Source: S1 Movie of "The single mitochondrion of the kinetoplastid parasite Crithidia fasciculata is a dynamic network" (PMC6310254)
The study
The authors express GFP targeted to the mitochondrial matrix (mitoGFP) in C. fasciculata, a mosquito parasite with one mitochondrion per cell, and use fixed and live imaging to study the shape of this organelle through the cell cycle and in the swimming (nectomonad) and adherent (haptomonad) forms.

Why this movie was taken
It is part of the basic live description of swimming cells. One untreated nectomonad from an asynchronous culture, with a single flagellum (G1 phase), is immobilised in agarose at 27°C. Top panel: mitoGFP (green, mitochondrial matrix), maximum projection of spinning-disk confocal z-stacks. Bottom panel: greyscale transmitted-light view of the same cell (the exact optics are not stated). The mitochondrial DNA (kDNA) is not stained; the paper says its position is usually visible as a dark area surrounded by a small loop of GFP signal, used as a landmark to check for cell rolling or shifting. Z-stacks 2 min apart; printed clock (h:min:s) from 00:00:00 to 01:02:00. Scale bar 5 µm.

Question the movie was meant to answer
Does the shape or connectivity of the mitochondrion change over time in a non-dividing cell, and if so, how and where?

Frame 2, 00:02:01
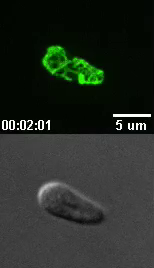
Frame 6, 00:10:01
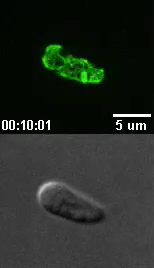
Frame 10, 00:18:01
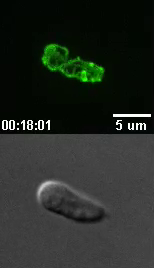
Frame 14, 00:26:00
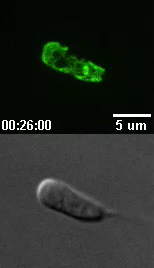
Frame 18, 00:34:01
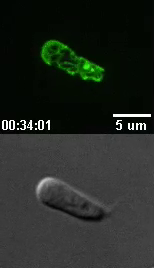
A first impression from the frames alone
Breaks and rejoinings recur at one axial level, the cap/midsection border. The frames show a link at this level weakening from 2 min, open at 8-12 min, closed at 16-22 min, open at 24-26 min and closed at 28 min. A gap then opens on the opposite side at the same axial level from 34 min. During 18-24 min a small bud or strand tip on the midsection edge points toward the hook tip across the gap. A favoured site could reflect a local weakness, a fission/fusion hot spot, or the border of a region held to the cortex or nucleus (inference). The events after 22 min overlap the roll, so they count for less.

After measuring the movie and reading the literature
One long-lived gap, not a recurring breakpoint
In this parasite's single mitochondrion, a strand at the edge between rear cap and middle is lost early and is not seen again until about 28 minutes, when the cell also rolls, so this movie does not show repeated breaking and rejoining at one fixed place.

Crithidia keeps one branched mitochondrion. In this swimming cell it looks like a dense rear cap and a dense front mesh joined by a few strands. The first reader saw the strand at the cap's upper edge break and rejoin repeatedly at one level.

What the claim most needs is a 3D record registered to kDNA and nucleus, and that cannot be made from projections. Two tests could be run. Neither supports the claim.

First, does the strand come back at 16-22 min? Along the outer edge the link weakens from 0.80 of median signal at 0 min to about 0.2 at 8-12 min, as the reader said. At 16-22 min it is still 0.22-0.26. The same measure catches the lower-edge fusion arrowed in the paper. The images show why: the hook closes into a loop on its own cap while a notch to the midsection remains. The edge next looks closed at 28 min, just after the bright body taken as the kDNA pocket moves from 0.82 to 0.39 of the cell width. Fusion and a changed view cannot be separated there. A measurement that limits my own wording: deeper in the cell the cap stays linked throughout (0.42 or more). Only an edge strand is missing.

Second, are gaps gathered at one level? I count 8 gaps in two cells, and 3 lie within 5% of one third of the length (P = 0.06); the pooled test against even spread gives P = 0.30. The test is weak. The upper gap itself moves from about 25-40% to 45-58%.

Some evidence goes the other way. Six of 8 gaps centre at 20-50%, a window I chose afterwards. The second cell, which does not roll, has one and possibly two brief cap-edge openings. Faint strands cross the gaps at 14 and 52 min here. The lower gap is clear from 40 min, while the landmark moves little, so rotation alone is an unlikely cause (inference).

The paper already arrows this site at 14, 16, 20 and 24 min in Fig 4A and says remodelling is regionally uneven. It plots no break positions. Shared fission and fusion sites are known in human cells, with molecular markers.

My reading, for this one cell: ordinary remodelling in a sparse linking zone, plus a roll. A single hot spot is not supported; a broad weak zone is possible but unproven. Whether any event is membrane fission was not tested.

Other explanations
1. Fixed fission/fusion hot spot (about 8%). For: 3 of 8 gaps near one third; S2's brief cap-edge event or events. Against: pooled P = 0.30; S1's upper gap drifts by about 1.5-2 µm; 1 of S1's 3 gaps is at 58%, 1 of S2's 5 at 72%.

2. One static gap seen from different sides through rolling (about 8%). For: the 28 min closure follows the landmark shift. Against: on a cylinder the shift is roughly 55-65 degrees (inference), against about 180 needed; the lower link falls from 0.40-0.59 to 0.20 between 34-38 and 40 min with the landmark at 0.30-0.40. Rolling may still account for the 28 min closure alone.

3. Geometry (about 14%): few tubules run round the nuclear region, so losing one looks like a notch there. It is compatible with the leading account. For: few strands in S1, S2 and the Fig 4C cell; the paper notes fewer tubules at the nucleus. Against: no nuclear stain here; Fig 3A G1 cells show varied holes, not one standard gap (by eye).

4. Cell-shape indentation: the late outline dip is much shallower than the gap (by eye). Not sufficient.

5. Bleaching: cannot raise the upper link to about 1.0 while lowering the lower to about 0.1 in the same frames. Faint strands may still be lost.

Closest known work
PMC6310254 (source; opened, passages read): nearest. Same cell and same site arrowed; regional bias in words. Left over: only the edge-by-edge timing and drift of the gap in this cell, and the observation that the landmark moves after 20 min.

PMC9725753 (opened, passages read): in human cells, cycles of fission and fusion occur at shared ER-defined nodes. Same idea as the hot-spot reading; differs in being tested with fission, fusion and ER markers, in other cells.

PMC13142502 (opened, passages read): C. fasciculata dynamin-like protein in puncta near the flagellar pocket, in cytoplasm and on glycosomes; no cap-border band in the passages read.

Abstract only: PMC3986258 (morphology and fission/fusion fate), PMC9845740 (Toxoplasma mitochondrion tethered to the pellicle), PMC5421789 (T. brucei dynamin-like proteins).

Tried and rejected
Convex-hull defect labels merged outer gaps with inner holes and sometimes gave the wrong side (frames 27-28); replaced by edge-depth profiles at three thresholds and path strength at several depths. Frame 1 upper link depends on depth (0.22 at 0.8 µm, 0.80 at 1.06 µm). Deeper bands show the cap attached throughout, so I dropped any suggestion that the network separates. Axial-position tests on 8 gaps are underpowered, and gaps within a cell are not independent. The 20-50% window was post hoc and is not used as proof. The change profile includes motion and intensity, so it is not an event rate. Some late S2 frames fragment at the high threshold and were not used.

